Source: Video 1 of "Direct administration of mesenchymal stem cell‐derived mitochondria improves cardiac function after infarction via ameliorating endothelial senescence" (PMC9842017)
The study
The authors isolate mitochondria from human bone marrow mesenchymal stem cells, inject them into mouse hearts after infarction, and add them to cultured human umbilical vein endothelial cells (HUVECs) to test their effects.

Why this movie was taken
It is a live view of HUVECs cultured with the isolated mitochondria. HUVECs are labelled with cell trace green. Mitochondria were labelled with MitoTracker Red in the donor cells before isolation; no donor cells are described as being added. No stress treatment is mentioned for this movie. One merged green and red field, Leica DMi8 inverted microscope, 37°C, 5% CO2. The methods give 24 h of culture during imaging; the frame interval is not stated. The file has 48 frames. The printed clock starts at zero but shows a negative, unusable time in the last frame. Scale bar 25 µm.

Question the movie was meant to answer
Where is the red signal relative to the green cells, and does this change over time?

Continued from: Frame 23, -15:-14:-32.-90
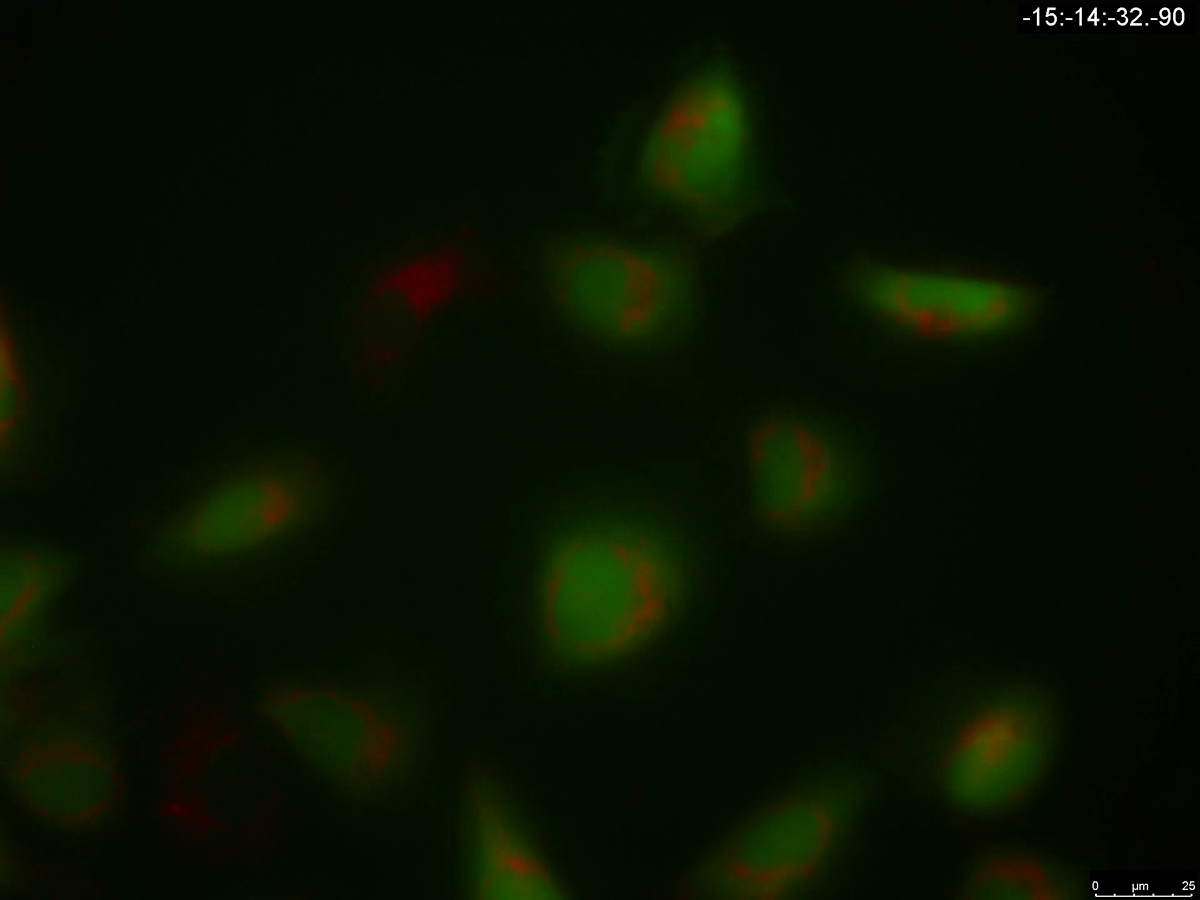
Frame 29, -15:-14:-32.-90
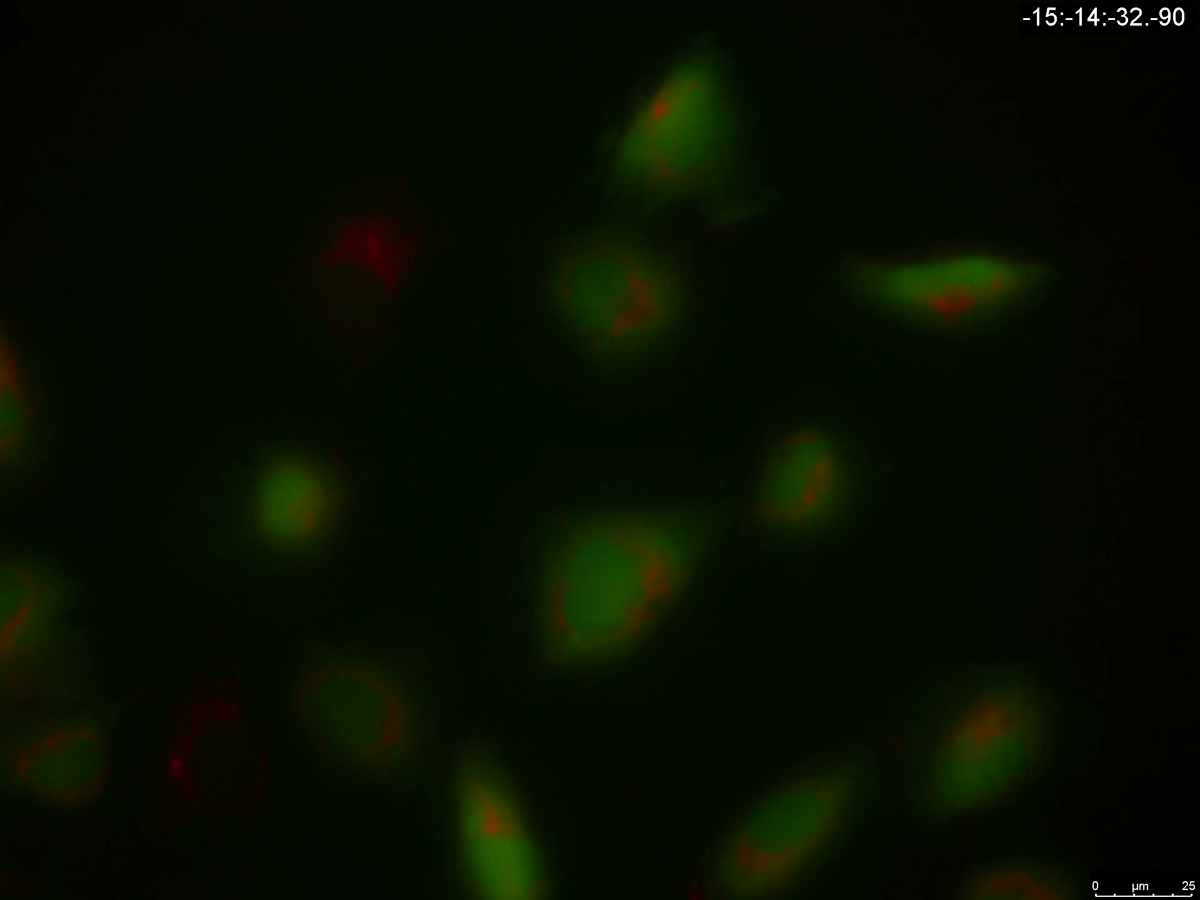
The oval HUVEC behind the CellTrace-poor cell pulls in its long tail and rounds up, with most of the collapse late in the interval. Its body shifts about 14 µm toward the pole that held the mitochondrial cluster, suggesting myosin-driven rear release. Its brighter CellTrace fits a thicker cell. Rounding before division is possible, but no division is visible.

The CellTrace-poor cell travels about 16 µm farther from the neighbouring HUVEC. It loses its side process and the mitochondrial remnant in its tail, though a short pointed tail persists, while its dense mitochondrial mass loosens into a cap over the nucleus. MitoTracker dims most where the mass spreads, as expected if packing sets local brightness. Part of the dimming is shared, because the HUVECs also lose roughly a tenth to a fifth of their MitoTracker signal here. Bleaching is the simplest reason; slow dye loss or a falling membrane potential cannot be excluded.

The large central HUVEC gradually extends a corner toward its smaller neighbour, on the side holding most of its mitochondria. The upper HUVEC draws its base away from a thin strand, probably a retraction fibre. MitoTracker signal stays within individual cells, with no visible transfer, leaving its origin open.

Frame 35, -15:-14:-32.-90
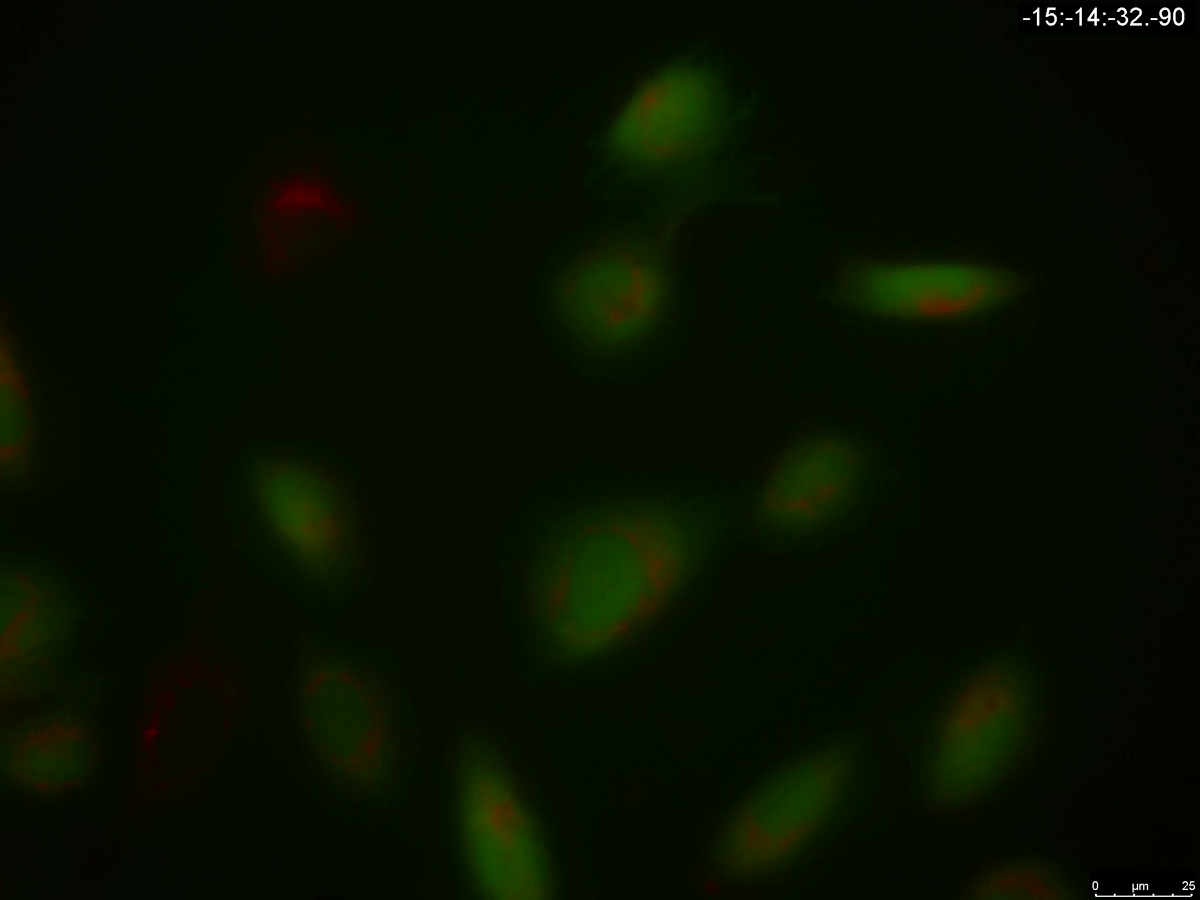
The oval HUVEC that had rounded up spreads again, lengthening early in the interval into a tilted spindle without dividing. That weakens the suggestion of rounding before mitosis and favours a contraction cycle: myosin pulls the cell in, then new adhesions let it flatten, which fits its dimmer CellTrace.

The upper HUVEC draws back from its base, leaving a fringe of fine fibres on the surface. These are probably retraction fibres, membrane tethers still held at old adhesions. A faint strand also runs from the rounder HUVEC below toward this fringe; a membrane bridge is possible. A weak, diffuse MitoTracker patch lies along the strand, but no distinct particle is seen moving through it.

The CellTrace-poor cell moves steadily another 20 µm or so away from the HUVECs. Its loosened mitochondria gather again into a dense, brighter bar ahead of the nucleus while its total signal hardly changes, so local MitoTracker brightness again follows packing. The second such cell narrows and grows a faint tail, so it too is probably a live, motile cell. The HUVECs' perinuclear MitoTracker signal continues to fade slowly, by roughly a tenth to a fifth, with no sign of new gain.

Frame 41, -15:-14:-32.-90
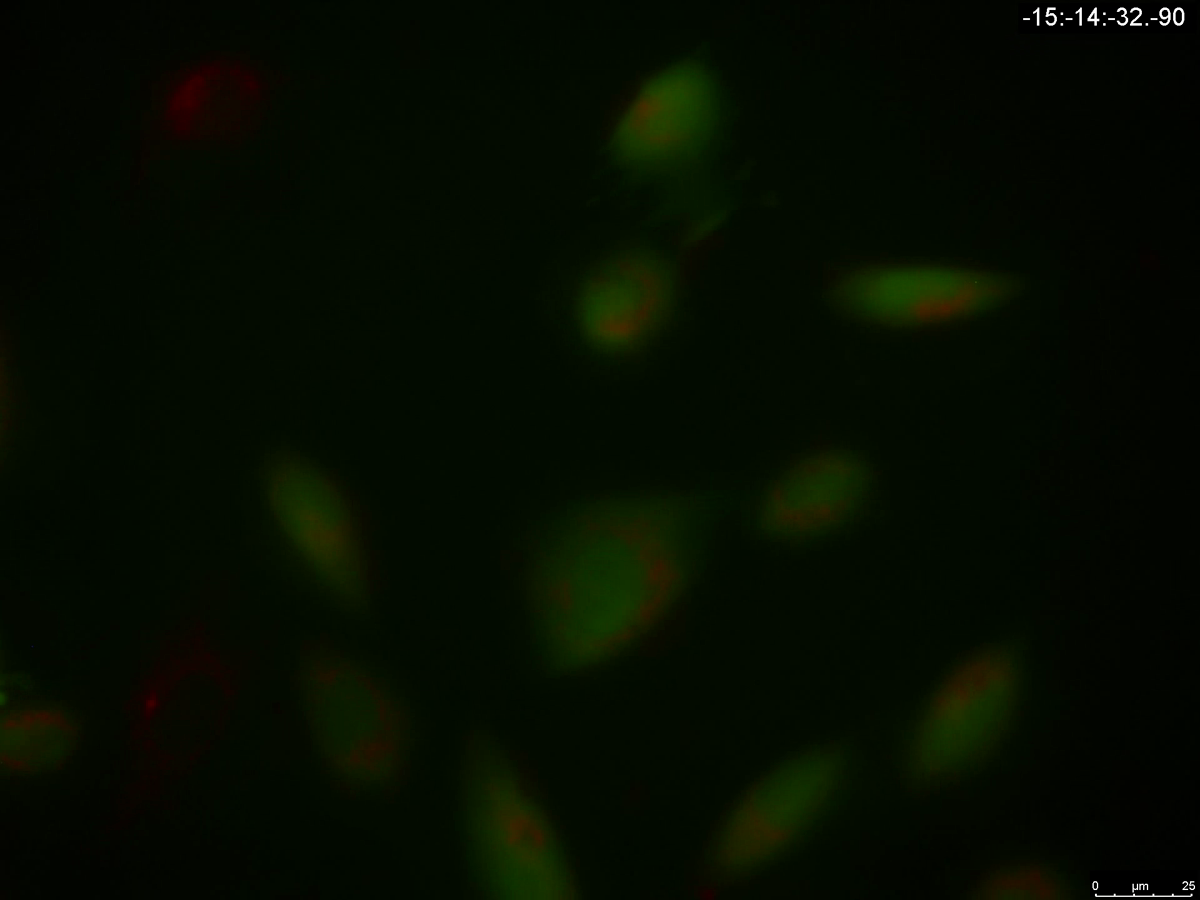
The CellTrace-poor cell now crawls persistently, covering roughly 35 µm farther from the HUVECs in steady steps, with a faint process trailing. Its mitochondria shift from a dense bar across the front to a broader patch along one flank of the dark nucleus, and MitoTracker dims as they spread. The local peak falls more than the total, so packing again contributes, but the total also drops by about a fifth, probably mainly from bleaching or focus. Forward movement continues, so a dense mitochondrial bar ahead of the nucleus is not required for it.

The upper HUVEC loses most of its fringe of fibres, leaving small CellTrace-bearing remnants. The strand toward the rounder HUVEC becomes a short, thicker piece with no visible link to that cell, which has compacted; its diffuse MitoTracker patch stays with it. Probably its attachments gave way and the membrane recoiled, weakening the idea of a stable bridge.

Two HUVECs leave the field, and the oval one narrows into a longer spindle. Perinuclear MitoTracker signal persists in the remaining HUVECs, fading slightly, with no transfer visible.

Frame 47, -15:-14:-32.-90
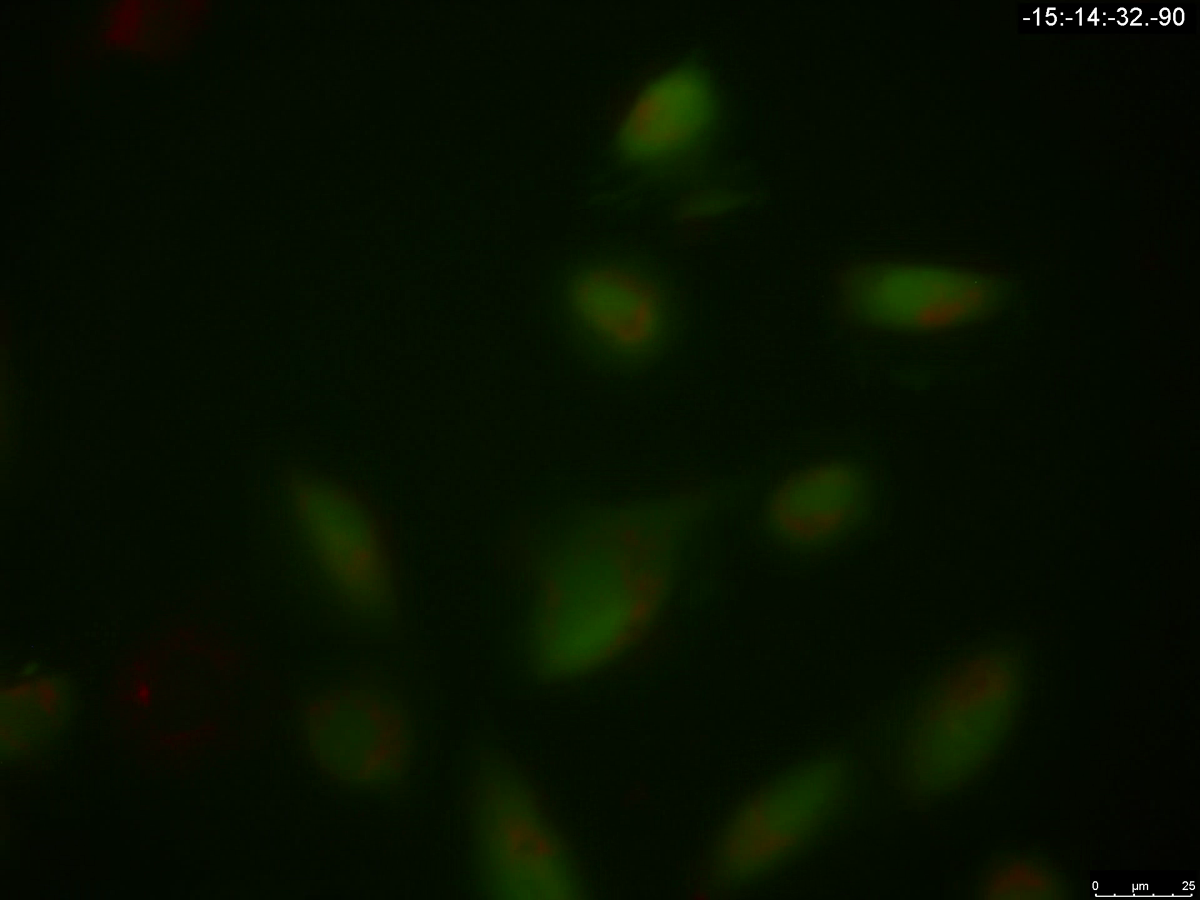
The rounder HUVEC below the upper cell reorganises its polarity: it narrows into an upright oval, then tilts and lengthens, while its mitochondria gather from a crescent along one side into a compact cluster at one pole. Cell turning and microtubule-based transport could both contribute, and the tighter packing needs no new uptake.

The large central HUVEC moves its nucleus and main body about 7 µm away from its smaller neighbour, while the tip of its corner stays nearly in place beside that cell. The corner is therefore drawn out into a thin process, probably a trailing tether held by an adhesion rather than an advancing front, and MitoTracker grains spread along that flank. No MitoTracker signal visibly crosses to the neighbour. The isolated elongated cell shortens and blunts, probably by drawing in its tips. The short strand below the upper HUVEC swings to a new angle early on and then holds it, so it probably is still anchored locally.

The CellTrace-poor cell travels roughly 25 µm and begins leaving the field, faster at first, with its mitochondria still on the leading side. The second such cell loses its tail and spreads into a rounder ring, keeping one bright spot. Perinuclear MitoTracker signal otherwise persists without gain, leaving its origin open.

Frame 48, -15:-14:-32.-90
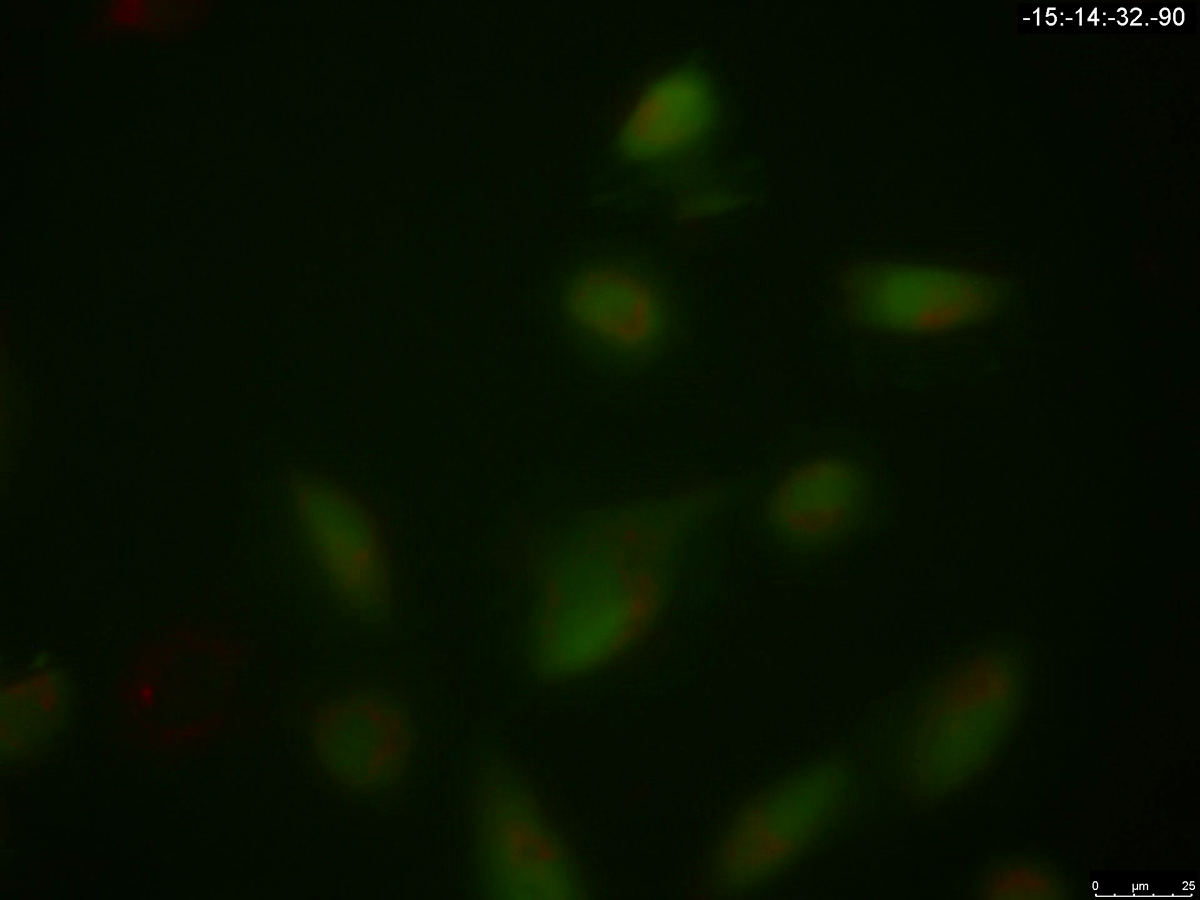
The HUVECs barely change in this single step. Cell outlines and nuclear positions nearly coincide, and each MitoTracker crescent or polar cluster stays in place. The small differences in grain are no larger than the focus flicker seen earlier. The large central HUVEC still holds its thin process toward the smaller neighbour, with no visible transfer. The anchored strand under the upper HUVEC also persists. Only the departing CellTrace-poor cell shifts noticeably, a few micrometres farther across the field edge, while the second keeps its faint ring and bright spot.

Over the whole movie, MitoTracker signal goes from sparse and mostly outside the HUVECs to perinuclear in nearly all of them. It rises mainly in the early hours, levels off, moves with each cell, and finally fades by a third to a half together with CellTrace, probably from bleaching. Uptake of donor mitochondria remains possible, but the nearly equal rise in every measured cell, including one with almost no CellTrace, and the threadlike networks favour leaked dye staining resident mitochondria. Z-sections and a genetic donor marker or donor mtDNA would be needed to decide.

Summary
HUVECs are adherent endothelial cells that crawl by extending actin-driven fronts and releasing their rears. Their own mitochondria normally form networks around the nucleus. At 00:00 they carry almost no distinct MitoTracker signal, and the sparse visible label lies mostly outside them. By about 2 h every HUVEC measured has gained a little. By 6 h crescents lie beside the nucleus in several cells, and by 10 h in many. Near 12 h the sharpest view shows branching mitochondrial networks. By 16 h most HUVECs have perinuclear signal, but the later gain is modest and partly reflects focus.

The first nine frames are just over 2 h apart, then the clock fails. That spacing would make the file about 96 h long, not the stated 24 h, so later intervals and speeds are unknown. MitoTracker signal levels off, follows each HUVEC as it turns, rounds or spreads, and then fades by a third to a half alongside CellTrace, probably from bleaching. A MitoTracker-positive, CellTrace-poor cell migrates between the HUVECs and finally crosses the field edge; a second stays nearby. The cells remain motile, and no division or visible transfer between cells is seen.

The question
The movie answers the location question partly. MitoTracker signal goes from sparse and mainly extracellular (00:00) to overlapping most HUVECs beside the nucleus (10:11), and this pattern persists through the stuck-clock frames. The crescents move with their cells, which argues against loose surface debris.

However, widefield overlap does not prove internalisation, and no particle is seen entering a cell. Eight measured cells fill almost in step: at 6 h their totals differ by only about 13% (standard deviation), and the rise slows in all of them together. Uptake of donor mitochondria that fuse with the HUVEC network is possible, but this evenness and the threads favour dye leaking into resident mitochondria. In other cells, MitoTracker reaches recipients without transfer of mitochondria (PMC13030966, PMC10917768). In the companion field, nearly all cells also light up gradually, while one very bright MitoTracker sphere loses most of its brightness within 4 h; it may be a dye source, but that is a guess. The frames cannot establish mitochondrial origin, function or benefit.

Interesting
First, two MitoTracker-positive cells carry little CellTrace. The roaming one is confidently a whole, motile cell, and the second probably is too. The roaming cell starts faint, with weak CellTrace, and gains MitoTracker in step with the HUVECs, so it is more likely a poorly labelled HUVEC than a carried-over stained donor cell. Whole cells can contaminate mitochondrial isolates (PMC10426050), so plating the preparation alone, CD31/CD90 staining and donor genotyping would still be worthwhile. HUVECs given only the filtered supernatant of the preparation would test for leaked dye.

Second, the roaming cell often keeps its mitochondria ahead of its nucleus, and they spread and repack as it crawls. I am fairly sure of the pattern, but not of its cause. It could supply ATP to the front or simply follow the microtubules. Tracking a matrix-targeted fluorescent protein while disrupting Miro1 or microtubules would test whether positioning affects migration.

Third, the upper HUVEC leaves CellTrace-bearing fibres and remnants as it withdraws, and one strand also carries a diffuse MitoTracker patch. These are probably retraction fibres; migrasomes, vesicles that form on such fibres, are a guess. Confocal imaging with a membrane dye and tetraspanin-4, alongside genetically labelled mitochondria, would show whether they form and carry mitochondria.

